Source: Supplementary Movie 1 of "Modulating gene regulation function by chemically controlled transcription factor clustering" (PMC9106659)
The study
The authors build synthetic transcription factors (TFs) whose tendency to cluster is set by rapamycin, and test how clustering affects a target gene. In this line, doxycycline switches on the TF's DNA binding.

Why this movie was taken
To follow the TF and reporter transcription together in one live cell. It shows a human U2OS cell (monoclonal U2OS-7TetO line) carrying multiple integrated copies of a reporter gene with seven TetO sites. Left panel, GFP: EGFP fused to both the TF (rTetR-3xVP16) and its clustering mediator; bright foci are read as TF clusters. Middle panel, mCherry: PCP-3xmCherry, which binds PP7 stem loops in reporter RNA; foci are read as nascent transcription sites. Right panel: merge. The methods give 0.3 µg/mL doxycycline and 100 nM rapamycin, added about 12 h before confocal imaging (100x objective, maximum projections). One frame per 5 min, 355 min in total; no printed clock. Scale bar 10 µm. Cyan arrows appear in some frames; the movie description does not define them, but arrows in the related figure mark a reporter locus.

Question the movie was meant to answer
How, if at all, are EGFP foci and mCherry transcription foci related in space and time?

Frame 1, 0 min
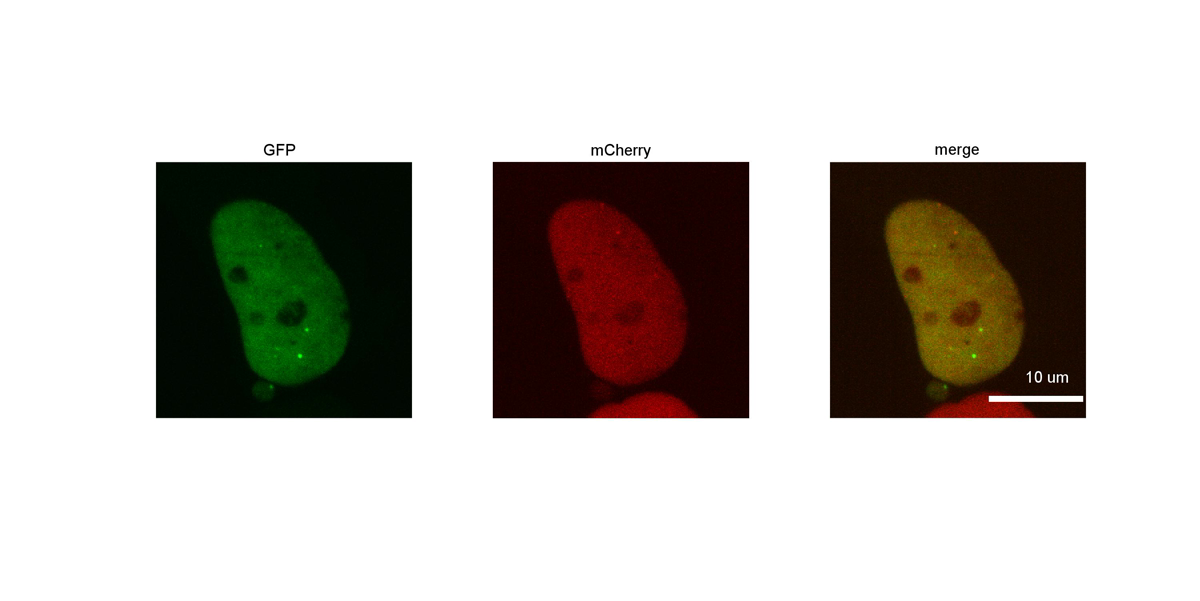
This U2OS nucleus carries a synthetic gene switch. With doxycycline, rTetR-3xVP16 binds the seven TetO sites in each reporter copy, and its VP16 domains recruit the transcription machinery. Rapamycin links the TF to its clustering mediator, so extra activator can gather at bound DNA. As polymerase copies the reporter, PP7 stem loops emerge and PCP-3xmCherry coats them, making a transcribing locus a bright spot. The movie asks whether TF clusters and transcription coincide, and whether they rise and fall together.

After about 12 h with both drugs, clusters already exist: two distinct EGFP foci lie near the lower end of the nucleus, with fainter ones elsewhere. Most TF and mediator still fills the nucleoplasm as a diffuse pool, largely excluded from dark areas that are probably nucleoli. PCP is also mostly diffuse, as expected for coat protein not concentrated on nascent RNA. The brightest clusters have no clear mCherry partner, while the faint mCherry specks near the upper end lack an obvious EGFP match. Clusters can therefore be present without detectable transcription, perhaps because those loci are between bursts or the clusters are off the reporter; one frame cannot distinguish these. A small EGFP-containing body beside the nucleus, possibly a micronucleus, has its own focus. The neighbouring nucleus has abundant PCP but little visible EGFP.

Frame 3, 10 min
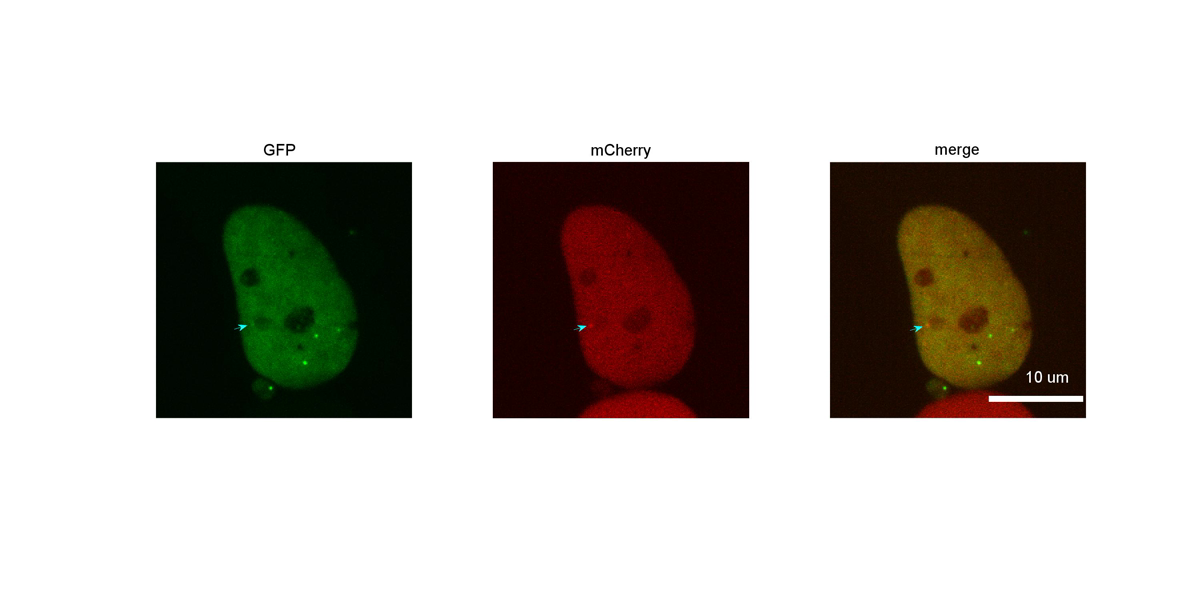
One reporter locus has probably begun transcribing. PCP-3xmCherry now forms a small, faint focus at the arrow, beside a small nucleolus near the nuclear edge, where none was clear 5 min earlier. Polymerases copy about 2 to 6 kb per minute in human cells [PMC4072947], so several PP7-bearing transcripts could build up within one frame interval. The marked site carries at most a faint EGFP spot, far weaker than the clusters at the lower end. A little bound TF may therefore be enough to start a burst here, and the absence of a bright cluster does not mean the absence of activator.

The speck near the upper end persists at 5 min but is no longer clear at 10 min. That would fit a burst ending, although a faint focus could also drift out of view or be a free RNA particle. Meanwhile the two bright TF clusters at the lower end persist, joined by a weaker one near the opposite nuclear edge, all without clear PCP partners. So far cluster brightness does not predict transcription; whether EGFP builds up further at the marked site is the next test.

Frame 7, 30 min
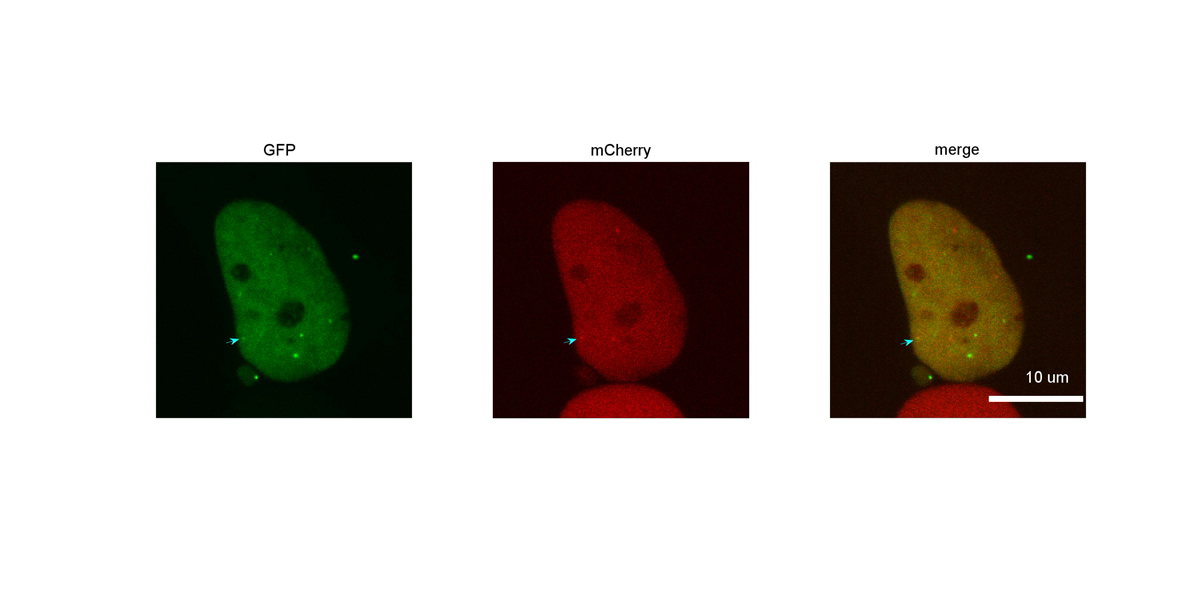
Transcription is flickering on and off at several places in this nucleus, and two of the active sites carry a weak EGFP spot. At 25 min a faint PCP signal is marked on the weak EGFP focus near the nuclear edge beyond the large nucleolus. By 30 min the EGFP focus remains but the PCP partner is no longer clear. If real, this would be a short burst at a locus that keeps its activator, though the PCP signal barely exceeds background.

On the opposite side, two PCP foci about 2.5 µm apart are visible together at 15 min: one beside the small nucleolus, where PCP was marked at 10 min, and one below it. They are therefore probably two reporter copies rather than one displaced locus. The lower of the two is still weakly active at 20, 25 and 30 min, and at 25 to 30 min a faint EGFP spot sits on it. The upper speck returns at 15, 20 and 30 min beside the same small dark area, which favours an intermittently transcribing locus over a free RNA particle. Another weak PCP focus appears in the lower nucleus at 30 min.

The brightest cluster persists without clear PCP. Faint local activator, rather than a bright cluster, is what the firing sites show so far.

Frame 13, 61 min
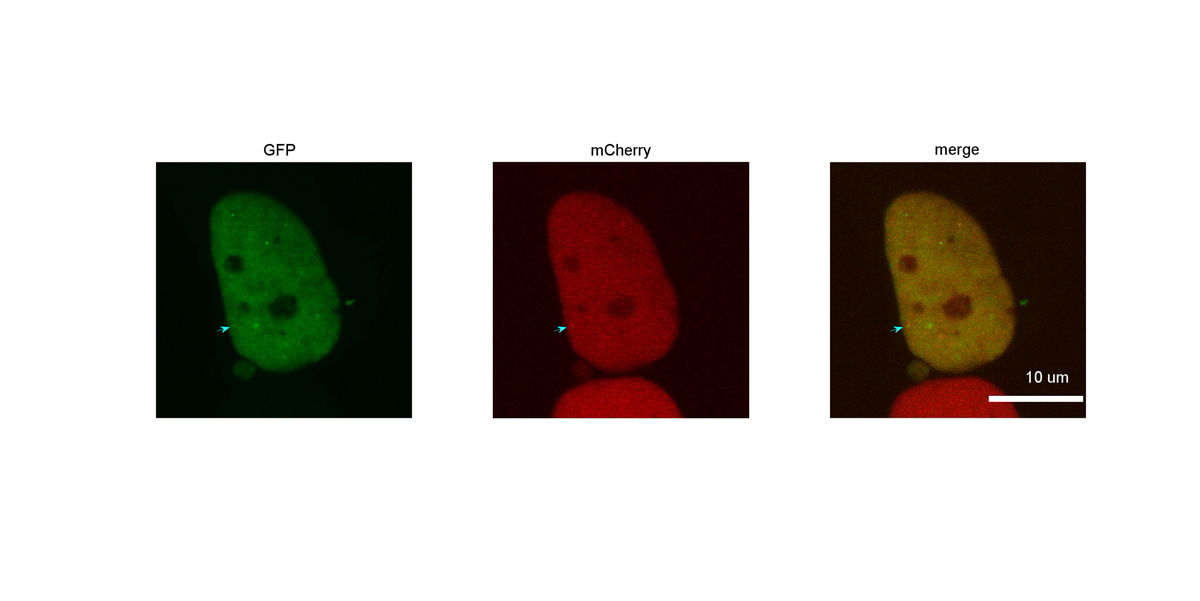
Reporter transcription stays intermittent, while the EGFP foci rearrange. PCP, already faint in the lower nucleus at 30 min, forms a compact focus there at 36 min, probably several nascent RNAs on one locus. The marked signal weakens through 41 and 46 min and is not clear at 51, so this burst lasts roughly 15 min. From 51 to 61 min, faint PCP is marked again at the nuclear edge, at the site active at 30 min once nuclear drift is considered, with no more than a trace of EGFP. A reporter there evidently switches on repeatedly. A focus near the opposite edge at 41 and 51 min may be another copy, with weak EGFP on it at 51.

The two brightest TF clusters of the lower nucleus, still strong at 41 min, are gone by 46 and have not returned at 61 min, although the diffuse pool remains. They may have dissolved, or left the imaged depth. Their loss brings no obvious fall in PCP elsewhere. A new TF cluster gathers just below the small nucleolus, visible at 36 and brightest at 51 to 56 min. It lies roughly 2 µm from the edge site: near, but not overlapping, and without PCP of its own.

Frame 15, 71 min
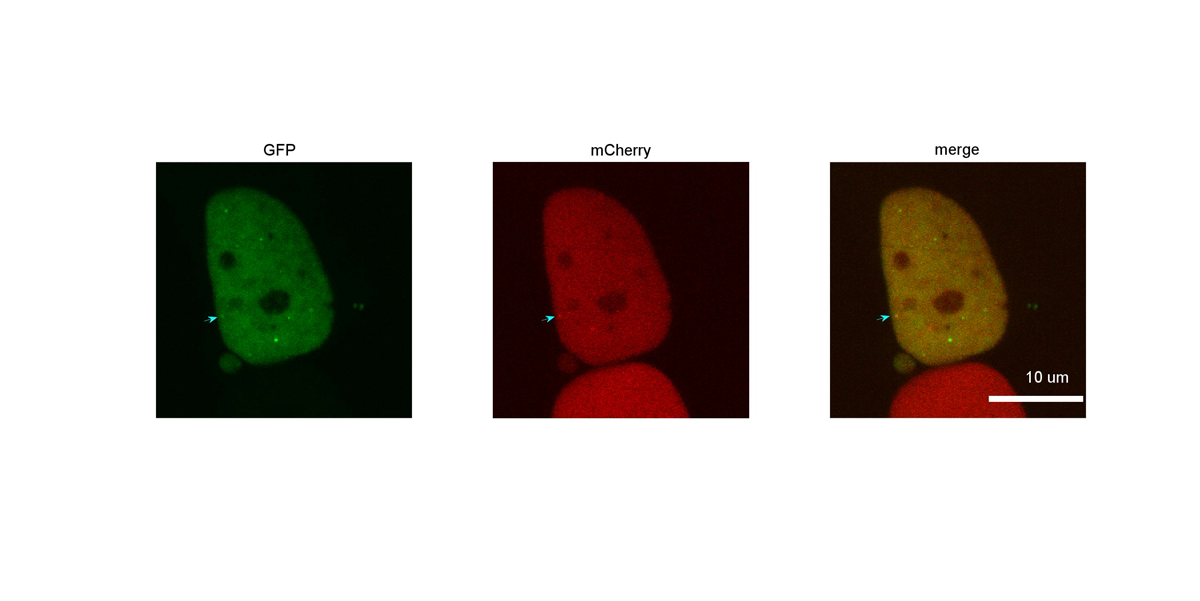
The reporter at the nuclear edge has fired again, more strongly. PCP-3xmCherry shows no clear focus there at 66 min, yet by 71 min it forms a compact one, at nearly the same place as at 61 min once nuclear drift is allowed for. A return within 5 min fits polymerases reloading on a locus that keeps some bound TF, though a focus dipping below background would look similar. A second PCP focus appears in the lower nucleus at 71 min. At 66 min the marked signal is instead the upper speck beside its small dark area, already faintly visible at 61 min.

Meanwhile, a bright EGFP focus is again present near the lower end at 71 min. Either TF and mediator have re-clustered within minutes, or an older cluster has returned to the imaged depth. It lies roughly 2 µm from the lower PCP focus, and the edge site has at most weak EGFP. Clustering and transcription thus both rise here, but at separate places, so their shared timing may be coincidence.

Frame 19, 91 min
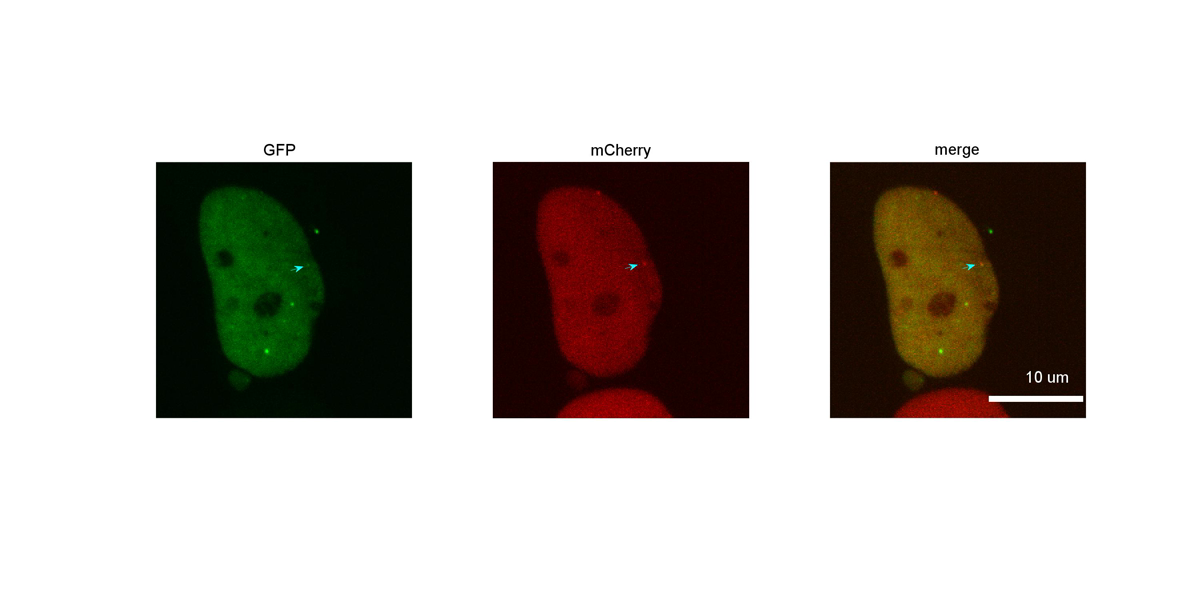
Individual reporter copies keep switching independently, and one active site may now carry a small TF cluster. PCP foci are weak or absent at 76 and 81 min. By 86 min PCP strongly marks the same edge reporter that fired at 71 min, about 2 µm below the site first seen beside the small nucleolus, and only a trace is left at 91 min. This supports repeated bursts from one reporter about 15 min apart. It has no clear EGFP partner at 86 min. A second PCP focus, near the upper tip, lasts from 86 to 91 min, also without clear EGFP.

At 91 min PCP gathers at the marked site near the opposite edge, where a faint EGFP spot appears to overlap it. That fits modest local activator feeding transcription, though one frame cannot show which came first.

Bright TF clusters sit elsewhere. A compact one beside the large nucleolus stands out at 81 and 86 min and is still present at 91, with no PCP. The brightest lower cluster is present at 76 min, indistinct at 81 and 86, and bright again at 91, still without PCP. The nucleus also changes shape, so movement in depth could explain this as well as re-clustering. A bright EGFP spot outside the nucleus, probably an aggregate or vesicle, shows that not every EGFP focus reports TF on nuclear DNA.

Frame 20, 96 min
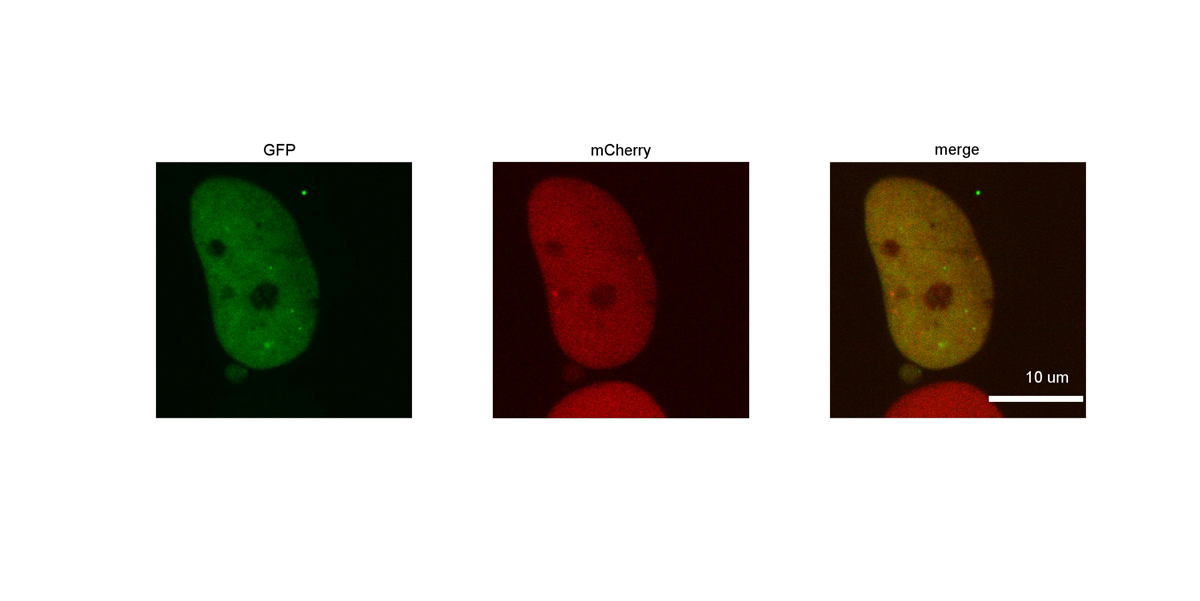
Several reporter copies are now transcribing at once. PCP-3xmCherry forms a strong focus right beside the small nucleolus, at the site first seen at 10 min; I will call this the edge locus. A weaker PCP focus lies roughly 2 µm below it, at the site that fired at 71 and 86 min; this is its partner. The two foci are thus separate copies with different histories: the partner dims as the edge locus, not clearly active since 15 min, comes on. On the opposite edge, the site marked at 91 min still holds PCP after nuclear drift, so its burst spans at least two frames, while the upper-tip focus is gone.

None of the active sites has a strong EGFP focus, and the faint overlap at 91 min is no longer convincing. The brightest lower TF cluster is dimmer and more spread out, and small EGFP foci appear elsewhere without PCP partners. The EGFP spot outside the nucleus moved about 3 to 4 µm relative to it, which supports a mobile vesicle or aggregate.

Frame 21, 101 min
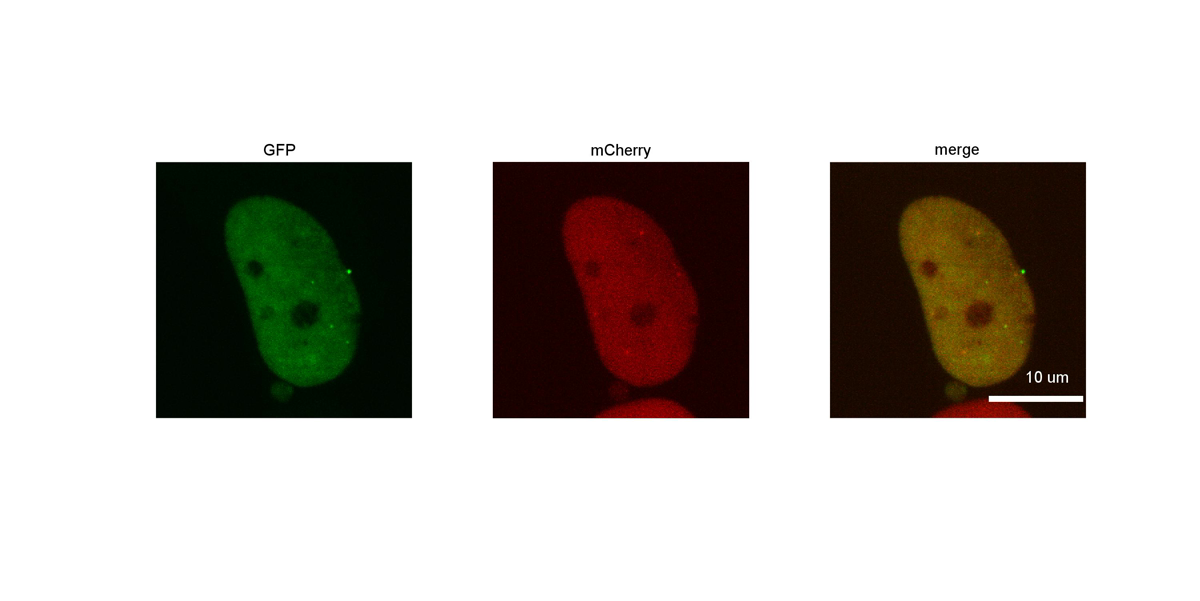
The active set of reporter copies has changed within 5 min. PCP-3xmCherry gathers again at the upper site beside its small dark area and in the lower nucleus, while the edge locus that fired at 96 min drops to a barely visible trace and its partner below disappears. Transcripts there have probably been released faster than new ones started. The reporter on the opposite edge still holds PCP, so it has stayed active, or refired, across three frames since 91 min.

The EGFP body outside the nucleus has moved to the nuclear rim, less than about 1 µm from this active site. That proximity is probably chance, since PCP was there first.

The large lower TF cluster is now diffuse, with the lower PCP focus about 2 µm away, much as at 71 min. Three small EGFP foci keep their places relative to the large nucleolus, as expected for chromatin-bound TF, but without clear PCP partners. Visible clustering and transcription remain largely separate.

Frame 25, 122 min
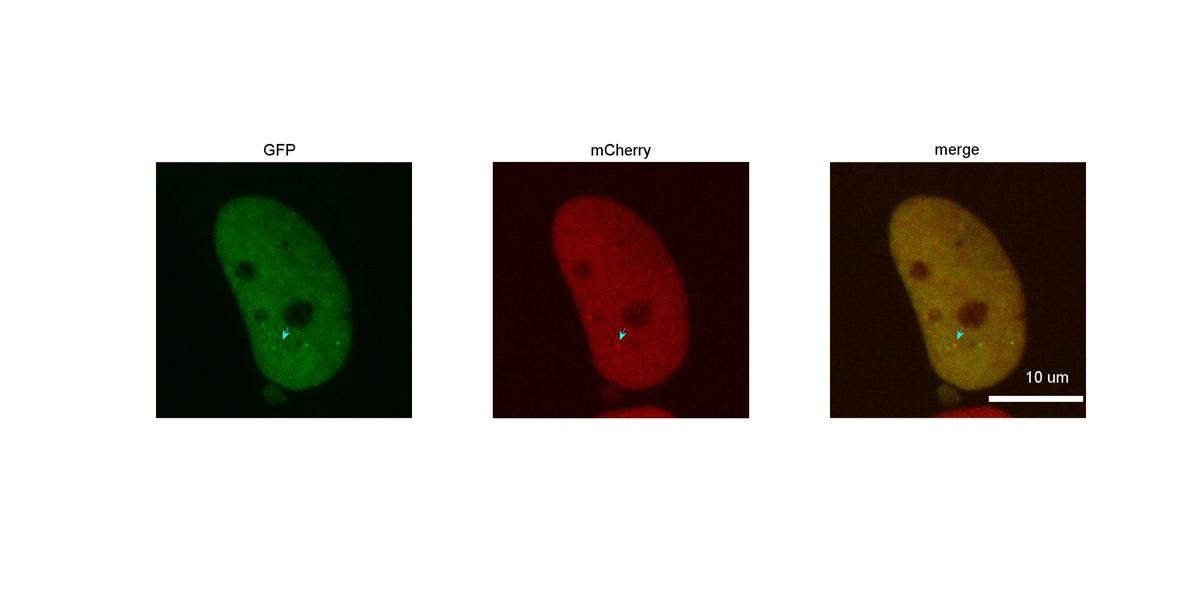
The nucleus passes its transcription from one reporter copy to others, each recognisable by its place relative to the nucleoli. The upper locus holds PCP-3xmCherry through 106 min and is dark by 112, so its burst lasted at least two frames. The lower locus drops out at 106 min, returns faintly at 112 and is clear at 117 and 122, which fits release of transcripts and then re-initiation. The edge locus keeps some PCP from 112 to 122 min, its longest run so far; its partner below appears at 117 min, and the opposite-edge reporter is visible again at 122.

The large lower TF cluster brightens at 106 and 112 min and is gone at 117, while PCP at the lower locus strengthens. The two are still roughly 2 to 3 µm apart, so this is probably not a handover. At 122 min a small EGFP focus lies within about 1 µm of that active locus: the closest pairing here, but not a clear overlap. Activator nearby may help sustain firing, though one frame cannot show this.

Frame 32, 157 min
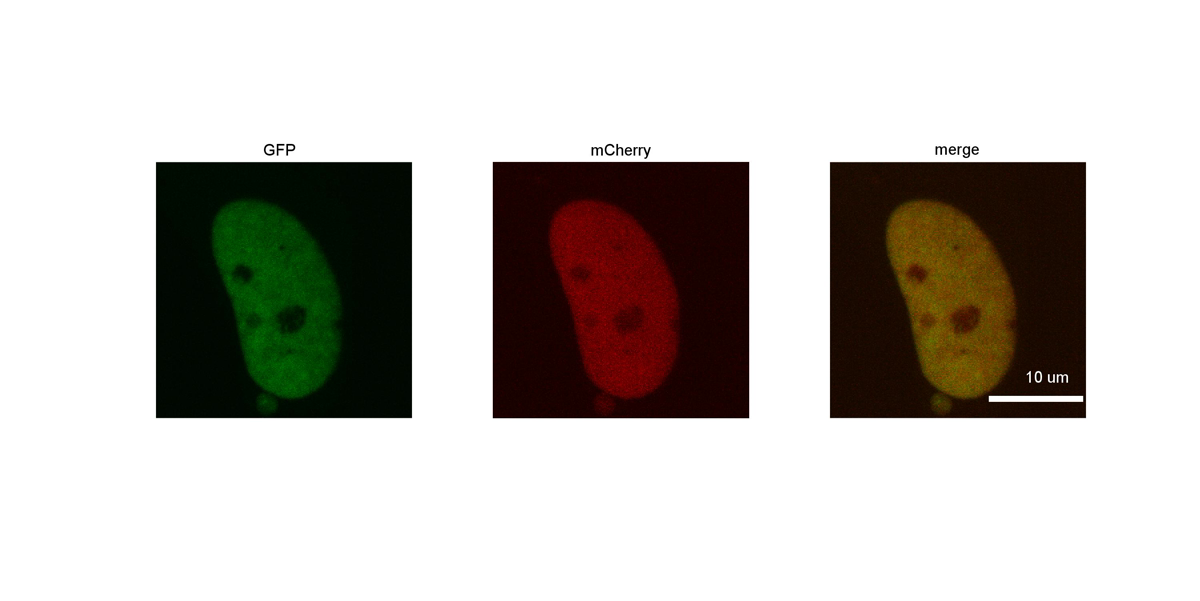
The lower reporter now gives the best evidence so far of a TF cluster on an active gene. At 127 min an EGFP focus and a PCP-3xmCherry focus meet at the marked site, so the near-pairing at 122 min was probably a real association. EGFP is lost there at 132 min while weak PCP remains, gathers again at 137 and is bright at 142 with barely detectable PCP. This fits activator staying near, or returning to, a locus between bursts.

Other copies fire with little visible activator. PCP marks the edge locus at 132 min with a weak EGFP spot on it, and the locus is strongest at 152. The opposite edge is active at 132 and 137. The upper site is on from 132 to 142 and at 152, appearing at 142 and 152 as two foci roughly 0.5 µm apart, perhaps replicated sister copies. A further site to its side, nearer the upper nucleolus, is weakly on from 142 to 152. By 157 min no distinct PCP or EGFP focus remains, though both diffuse pools persist.

EGFP foci in several places fade together at 132 min, including one at the small body beside the nucleus, and are back by 137. The nuclear outline and nucleoli stay as sharp at 132 and 157 min as before, and PCP foci are clear at 132, so a general loss of focus is unlikely. Tilting of the nucleus or a real lull remains possible.

